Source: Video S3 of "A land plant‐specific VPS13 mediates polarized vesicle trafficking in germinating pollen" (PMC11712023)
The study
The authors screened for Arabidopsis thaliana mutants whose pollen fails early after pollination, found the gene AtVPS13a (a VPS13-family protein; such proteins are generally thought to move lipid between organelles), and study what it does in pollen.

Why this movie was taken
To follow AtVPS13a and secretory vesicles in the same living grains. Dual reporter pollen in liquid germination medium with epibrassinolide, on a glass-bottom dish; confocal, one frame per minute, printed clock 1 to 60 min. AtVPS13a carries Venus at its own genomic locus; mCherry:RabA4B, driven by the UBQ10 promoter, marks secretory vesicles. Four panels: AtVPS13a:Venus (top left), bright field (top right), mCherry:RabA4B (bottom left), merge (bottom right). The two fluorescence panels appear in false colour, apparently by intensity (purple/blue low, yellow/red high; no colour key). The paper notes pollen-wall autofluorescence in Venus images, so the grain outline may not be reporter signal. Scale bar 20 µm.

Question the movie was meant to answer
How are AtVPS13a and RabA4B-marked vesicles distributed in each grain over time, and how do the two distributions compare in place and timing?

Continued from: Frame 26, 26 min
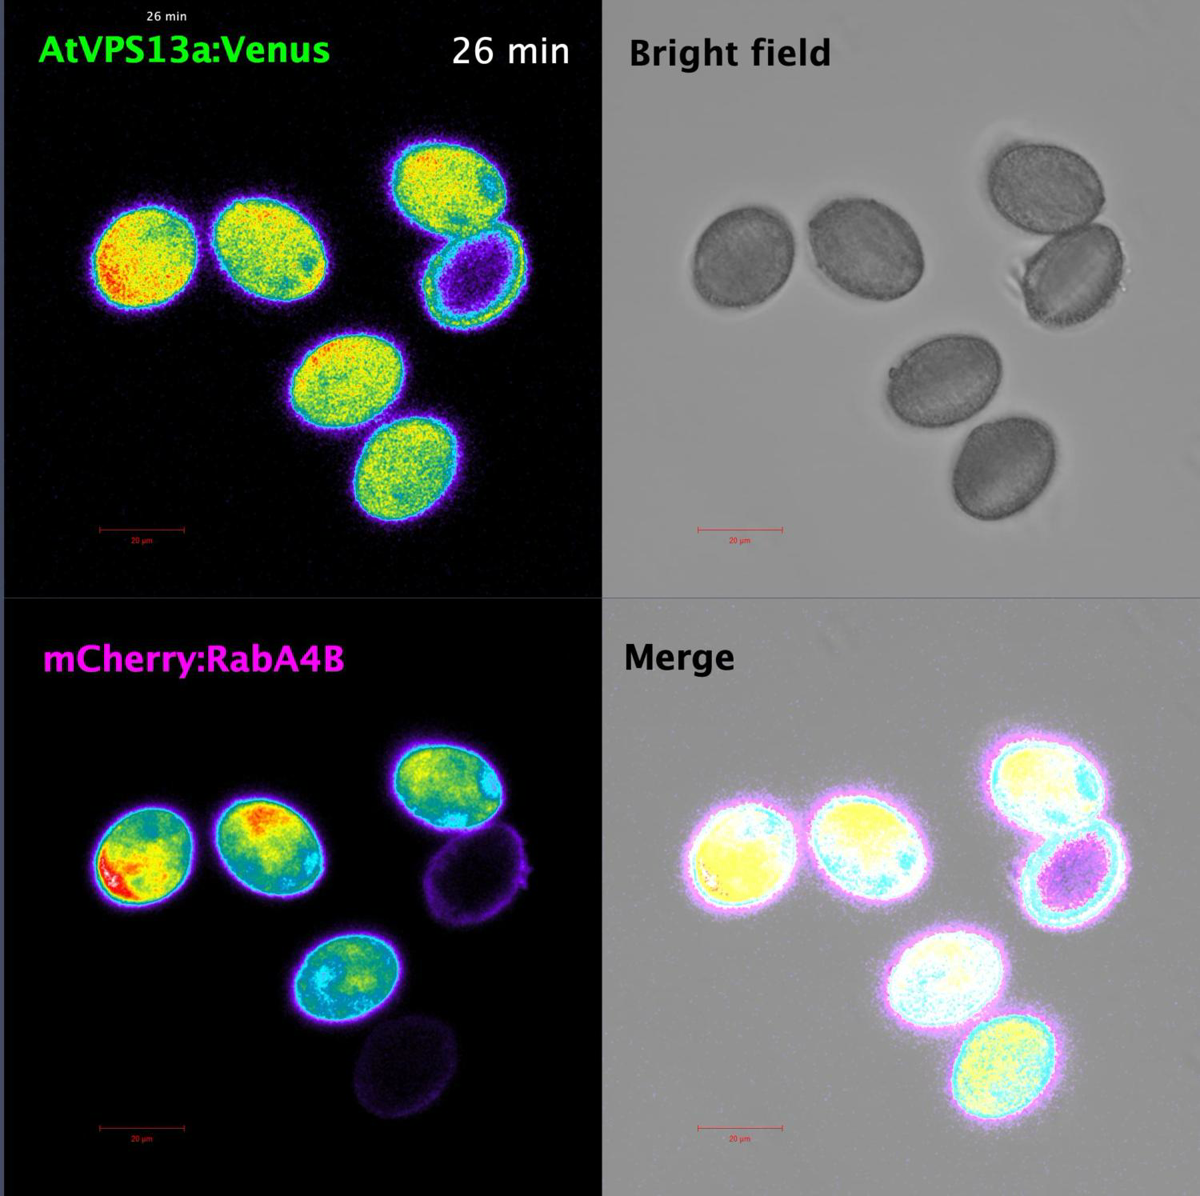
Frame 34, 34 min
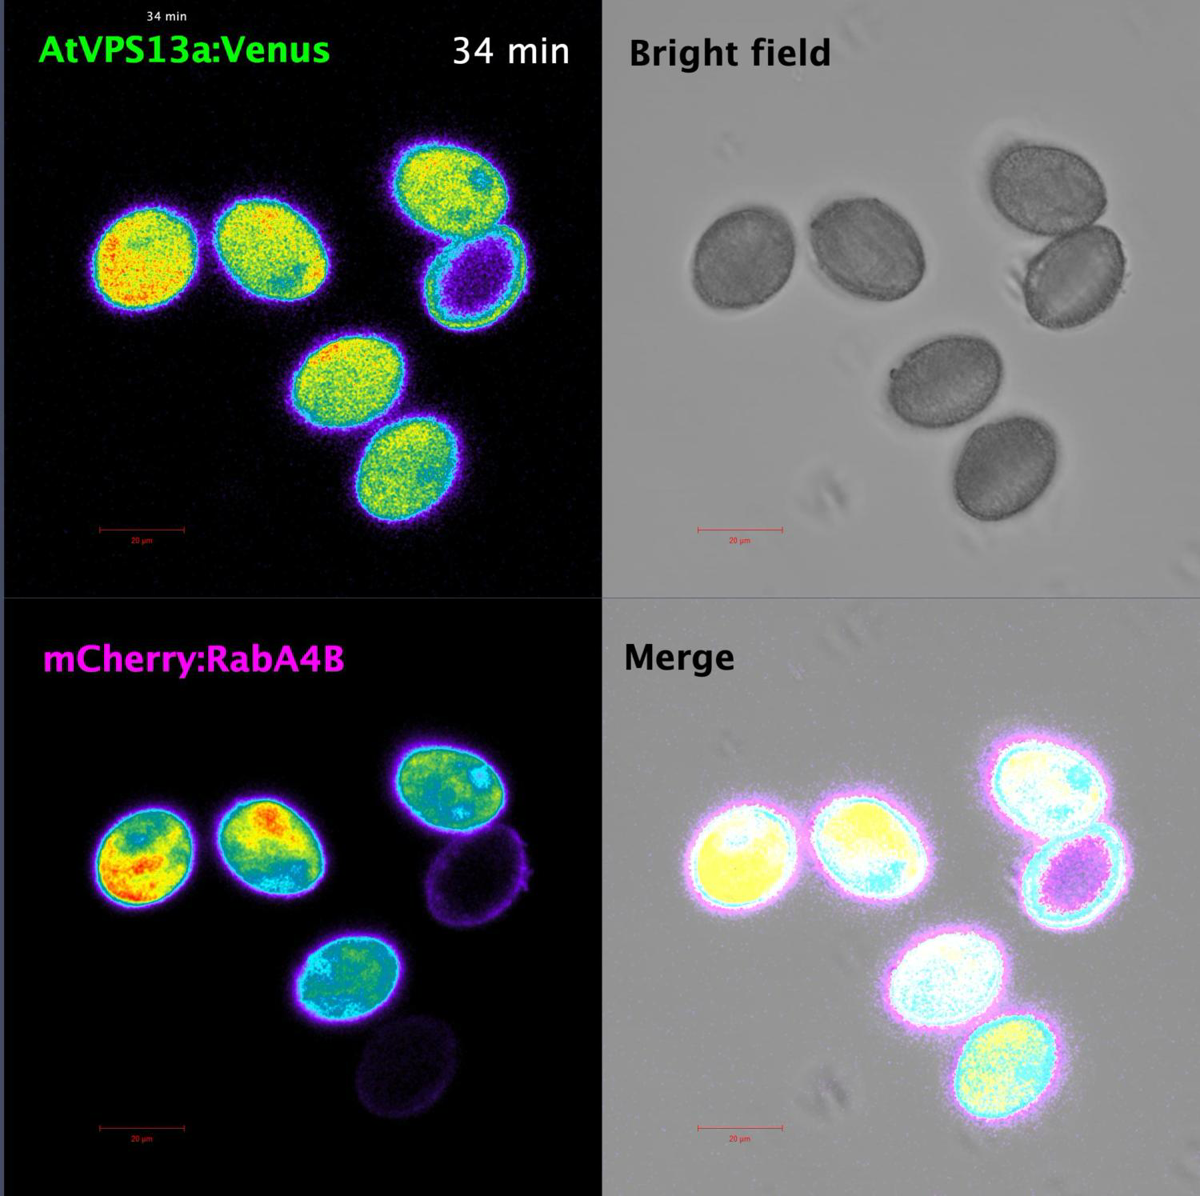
The lowest grain is building up AtVPS13a beneath the end that faces the middle grain: after a brief dip near 29 min, its enrichment there climbs to about 14% above the grain average by 34 min. A zone low in the marker sits on one side of the grain, so displacement could contribute. Its outline is still smooth; no grain has bulged.

The leftmost grain strengthened its candidate site, then loosened it. RabA4B vesicles packed against the lower cortex, densest at about 29–30 min and still dense at 31 min. By 33 min they had spread inward as a band, and by 34 min that band was looser. AtVPS13a evened out over the same few minutes, with no resolvable lead. Repeated filling and release fits a site that captures vesicles without stable anchoring, but bulk circulation would look similar, and every grain's fluorescent outline shrinks slightly from 31 to 34 min, so a small focus change may add to the loss.

The neighbour's flank cluster likewise peaked around 30–31 min and faded. Its zone low in both markers has moved from the end to the lower flank, and a thin AtVPS13a-rich rim returns at that end. The middle grain keeps its AtVPS13a-rich upper flank without a vesicle cluster; its overall dimming is shared by other grains.

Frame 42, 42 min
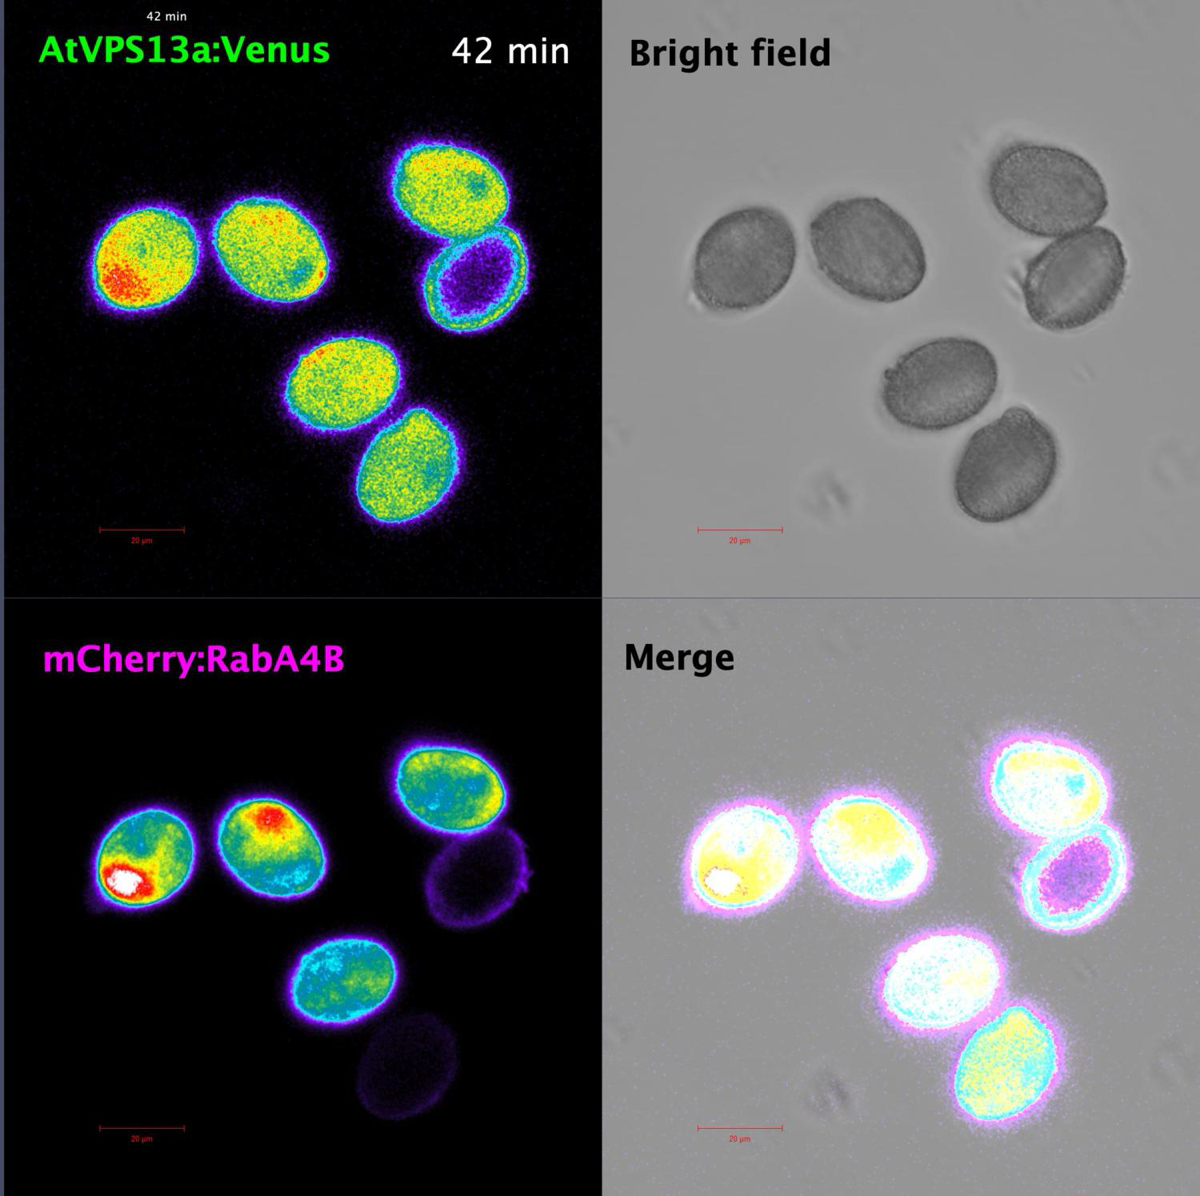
The grains are moving from searching to germinating. The lowest grain's wall yielded at one end within a single minute, between 34 and 35 min, and a blunt dome about 1.6 µm high has faced the middle grain since then with little further growth. AtVPS13a was already enriched under that end in the minutes before, and its enrichment peaked as the dome appeared, then eased, so here it precedes outgrowth. Without mCherry:RabA4B, this grain cannot show the vesicles' timing. In other work, Arabidopsis grains first inflate a round bulge for about 12 min before tip growth (PMC4404733).

The leftmost grain has recaptured its vesicles, so the release by 34 min was a pause rather than lost polarity. RabA4B condensed at the lower cortex by 37–38 min, then grew into a saturated mass that held through 42 min. AtVPS13a gathered there over the same minutes as a broader patch, with no resolvable lead. A bright bump appeared outside the adjacent wall abruptly at 41 min, with faint signal from both channels beside it; it may be an emerging tube or released material. Sustained retention now favours local targeting, probably actin-guided, over circulation alone.

The neighbour maintains its RabA4B flank cluster with milder AtVPS13a enrichment there. In the upper right grain, RabA4B newly lines the end near the collapsed grain, with almost no AtVPS13a rise.

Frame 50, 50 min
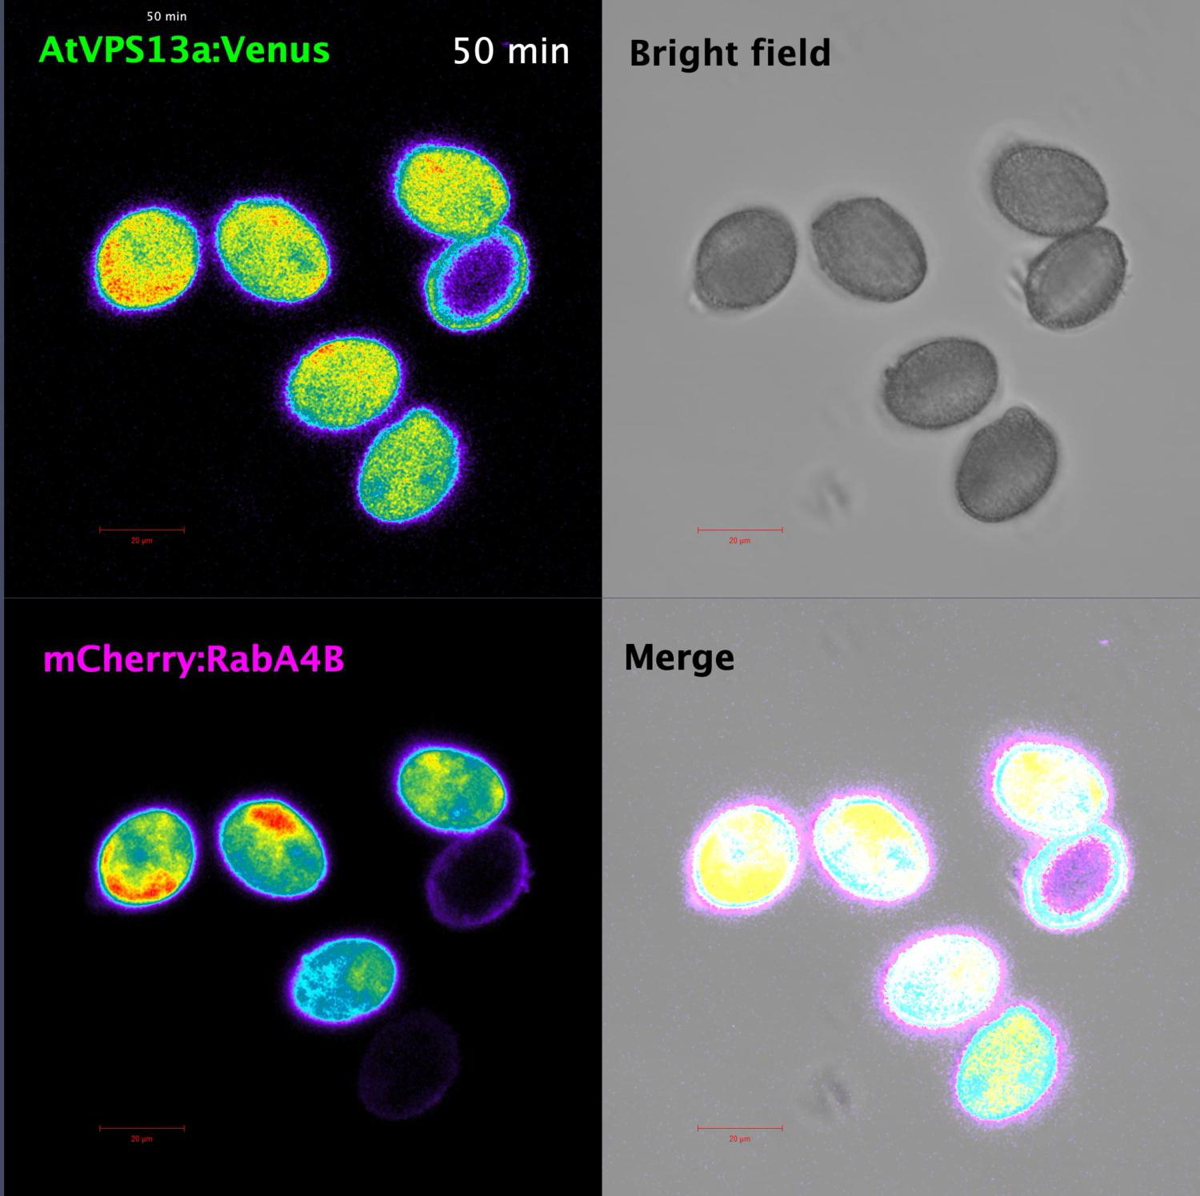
The leftmost grain released its vesicles again without germinating, so retention through 42 min was weaker evidence for a secured site than I suggested. Its saturated RabA4B mass was still larger at 43 min, broke up by 45 min, then re-formed by 49–50 min as a thinner crescent along the same lower cortex. AtVPS13a changed over the same minutes, its patch spreading by 45 min and a weaker lower-side enrichment returning, with no resolvable lead. The mass may have dispersed, left the focal plane or partly fused with the membrane; the bump outside the wall persists but has not grown, so tube emergence is unsupported.

The neighbour's flank cluster also loosened by 45–46 min and returned by 49–50 min, with AtVPS13a dipping and recovering by a smaller amount. The upper right grain instead gathered RabA4B on its upper flank, peaking near 47 min, with a small AtVPS13a enrichment there. The grains' fluorescent outlines stay steady from 43 to 46 min, so focus alone does not explain these changes.

In the middle grain, both markers gathered at the end beside the lowest grain, strongest around 43–47 min, then loosened. Vesicles were also rich at that end during the first 11 min.

The lowest grain's dome has stalled, at just under 2 µm, without a clear AtVPS13a focus at its tip.

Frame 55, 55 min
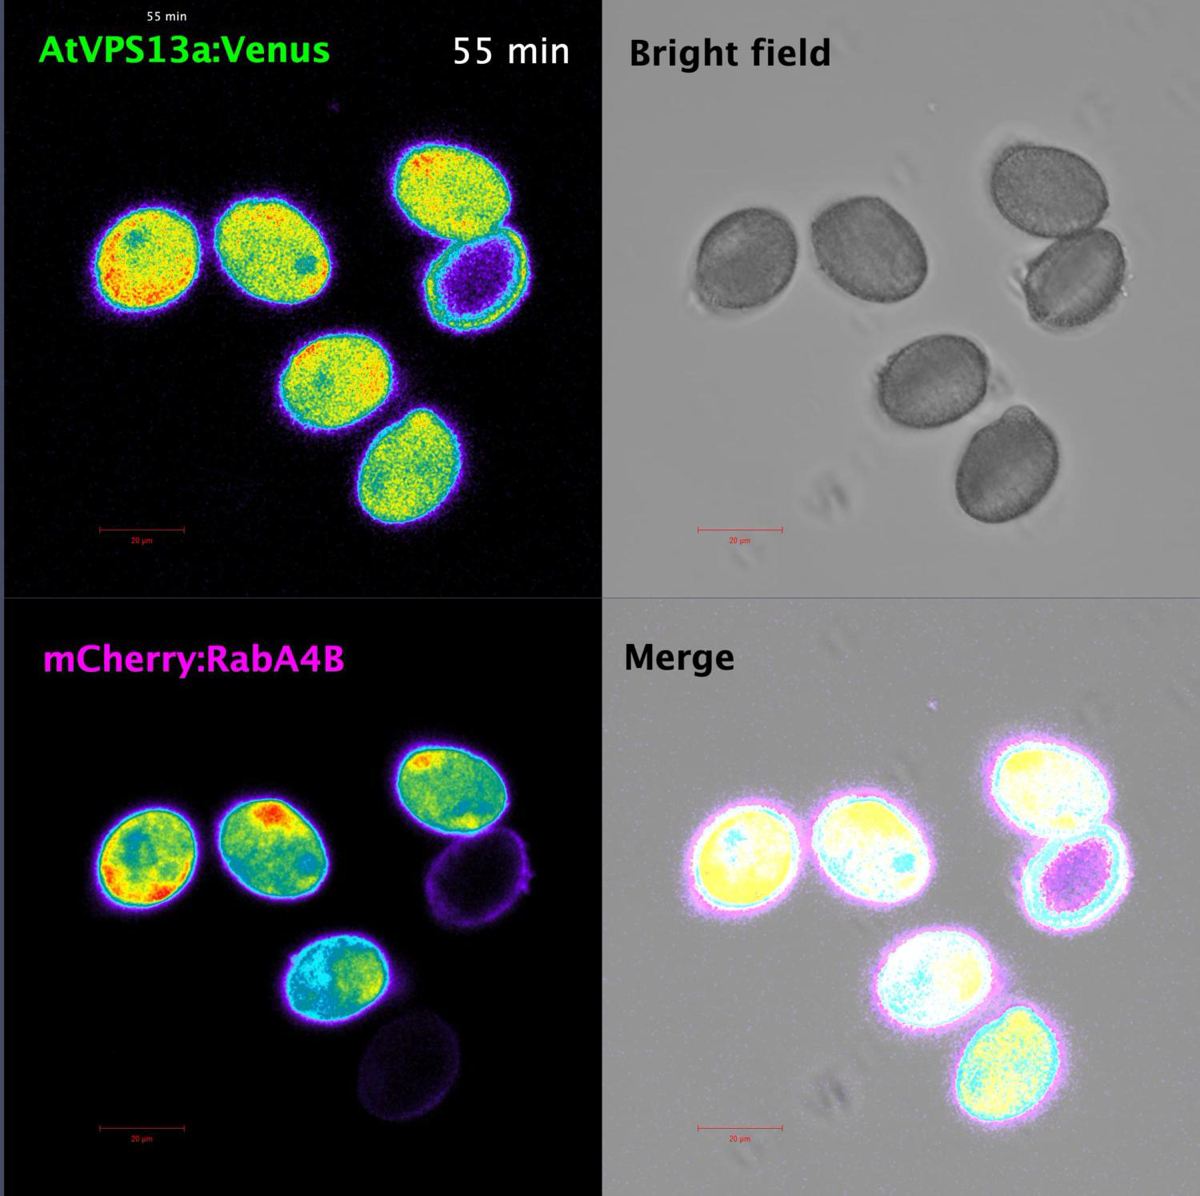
The middle grain is probably beginning to lose cytoplasm at the end where its vesicles and AtVPS13a have gathered again since about 51 min. Faint granular material appears just outside that end from about 53–54 min and is clear at 55 min, when a trace of mCherry first lies beyond the wall. The grain's end looks flatter, and the whole grain has been displaced about 2 µm away from the lowest grain since 51 min. A wall that softened there ahead of its repair would explain this, but the cause is not visible.

The lowest grain's dome persists without measurable growth. AtVPS13a fills it and is about 10% richer at its tip than in the grain as a whole at 55 min, more than at 50 min; this grain still cannot show the vesicles' timing.

The neighbour's vesicles dispersed from the upper flank by 52 min and re-formed there by 54–55 min, with AtVPS13a following in step but weakly. Returning to the same place suggests a cortical memory, probably from polarity proteins or actin, more than random streaming. The leftmost grain keeps its RabA4B crescent, now patchier, within the broader AtVPS13a-rich side. In the upper right grain, RabA4B spread over one half, then favoured the end away from the collapsed grain, where AtVPS13a is also enriched by 55 min.

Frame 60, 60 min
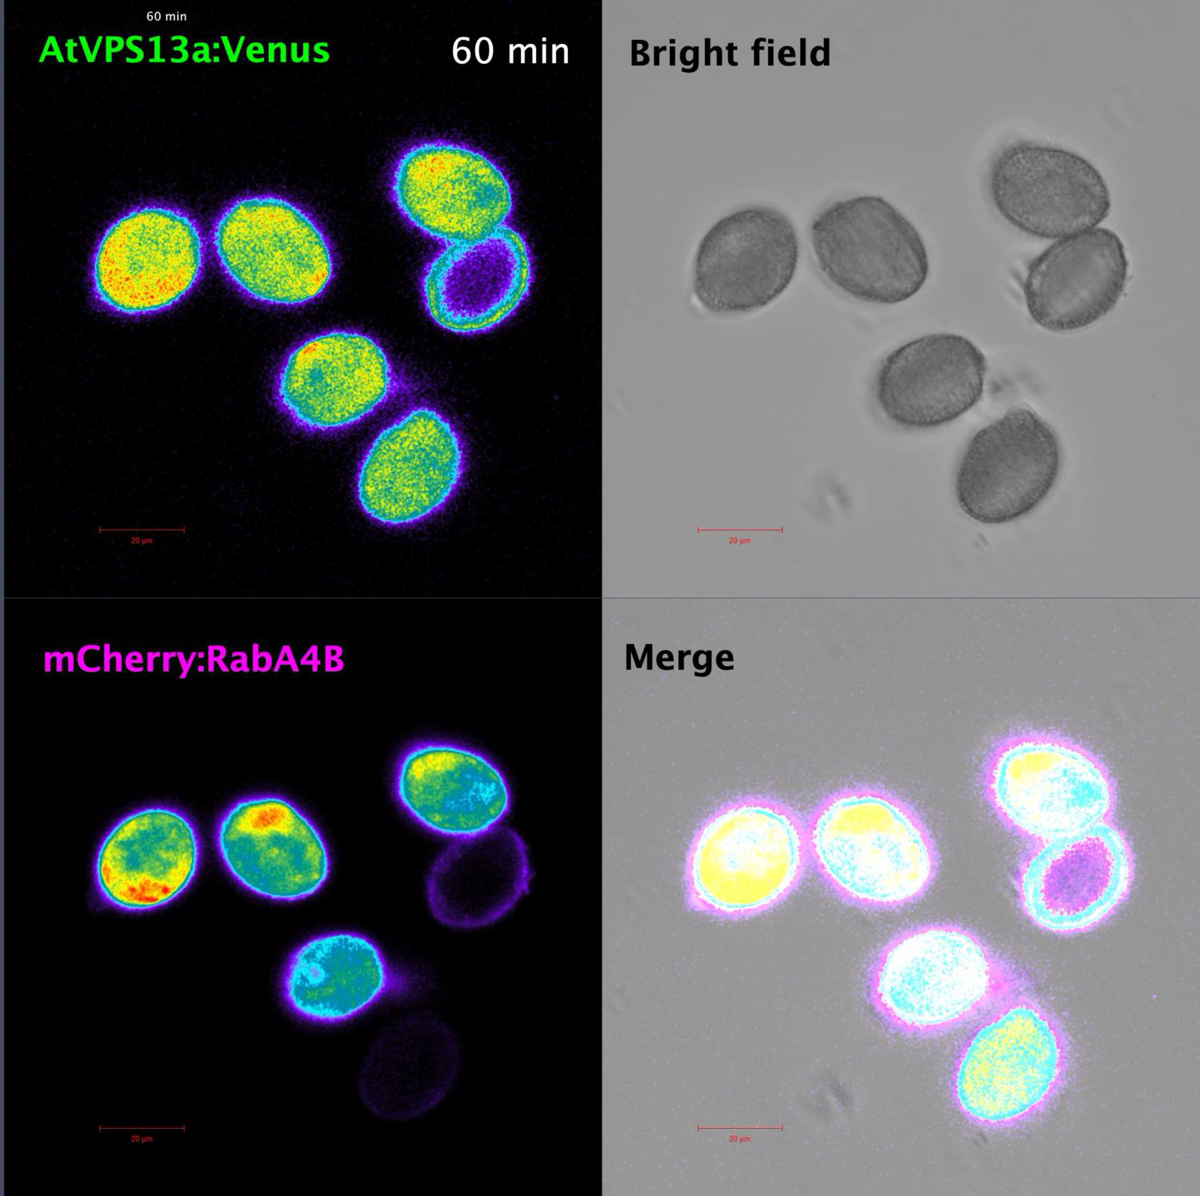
The middle grain is now most likely leaking cytoplasm rather than forming a tube. The granular material outside its end spreads and carries both signals, strengthening from 56 to about 58 min, while the grain loses roughly 5% of its area and 7% of its RabA4B signal relative to the other grains. The mCherry in this plume excludes the RabA4B-negative lowest grain as its main source. Turgor has probably breached a wall weakened at that end, before enough new wall was laid down. RabA4B loses its concentration there by 60 min, whereas AtVPS13a stays slightly richer than the grain average and also remains enriched on the upper flank.

The lowest grain keeps its dome, though it is lower, about 1.3 µm against 1.9 µm at 55 min, and its tip has lost the mild AtVPS13a enrichment. It may have lost some pressure, tilted or moved slightly out of focus, since all the fluorescent outlines shrink in these minutes.

The leftmost grain ends with RabA4B dense at its lower cortex inside a broader AtVPS13a-rich side; its neighbour keeps the flank cluster with mild AtVPS13a enrichment. After an hour without a sustained tube, the markers mostly rise and fall together in place, AtVPS13a with much lower contrast and sometimes richer elsewhere, and neither resolvably leads.

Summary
Pollen germinates by choosing one site and sending it secretory vesicles that supply membrane and wall for a tube. Here the grains repeatedly gathered and released vesicles, but none made a sustained tube in 60 min. AtVPS13a stayed spread through the cytoplasm with mild, broad enrichments; RabA4B vesicles formed denser, shifting clusters. The leftmost grain's vesicles left the lower cortex by 7 min, pooled internally, returned by 21–22 min, loosened by 34 min, massed again at 37–43 min, dispersed by 45 min and re-formed by 49–50 min; AtVPS13a changed over the same minutes. A small bump appeared outside that cortex at 41 min and did not grow. Its neighbour refilled one flank repeatedly, and the upper right grain kept returning to one end after excursions to the other. The lowest grain, lacking visible RabA4B reporter, enriched AtVPS13a at one end, then pushed out a dome there abruptly between 34 and 35 min; the dome stalled below 2 µm and was somewhat lower by 60 min. The middle grain probably began leaking cytoplasm at about 54 min. The system looks like polarity being tried before it is locked in, although cytoplasmic streaming, moving organelles and small focus changes explain some of the movement.

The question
Partly. The two distributions share regions and mostly rise and fall together, but differ in contrast. In the leftmost grain, AtVPS13a forms a broad zone on the side where RabA4B condenses (1, 10, 26, 42, 50 and 60 min). Around the cortex of the four grains carrying both markers, their changes match best with no delay, so neither leads at one-minute sampling; RabA4B swings several times more strongly. They separate in two places: the neighbour's AtVPS13a-rich end, where RabA4B favours the flank during most of the first 13 min, and the middle grain's AtVPS13a-rich upper flank, which has no matching vesicle cluster (26, 50 and 60 min). AtVPS13a was enriched at the lowest grain's bulge site before the bulge, but RabA4B could not be seen there, so the movie cannot compare them during outgrowth. Regional overlap does not show AtVPS13a on vesicles, and without a free fluorescent protein some shared pattern could be cytoplasm displaced by organelles. In another recording from this study, grains lacking AtVPS13a keep RabA4B in small peripheral patches rather than one large pool, which suggests the protein matters for gathering vesicles.

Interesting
1. Vesicles return to the same cortex after dispersing, in the leftmost grain, its neighbour and the upper right grain. This could mean a lasting polarity mark, perhaps ROP GTPase, actin or the exocyst subunit SEC3A, which marks future germination sites in Arabidopsis (PMC5225640). The recurrence is clear in this plane, the memory moderately likely. Test: image ROP, SEC3A and actin reporters in 3D, and depolymerise actin.

2. AtVPS13a gathers at the lowest grain's future bulge site, first at about 22–27 min and again from 30 to 35 min. It may help supply membrane lipid there, or simply lie in cytoplasm pushed aside by an organelle. The enrichment is about 10–15% in one grain, so it is only moderately sure. Test: repeat in many grains with RabA4B, ER and plasma-membrane markers and a free fluorescent protein as a volume control.

3. The middle grain probably leaks at the end where both markers gathered at 42–48 min and again from 51 min. Wall loosening may have outrun wall building there. Leakage is likely, the cause speculative, and one grain could be chance. Test: follow many grains with callose or pectin stains and a viability dye, varying medium osmolarity.

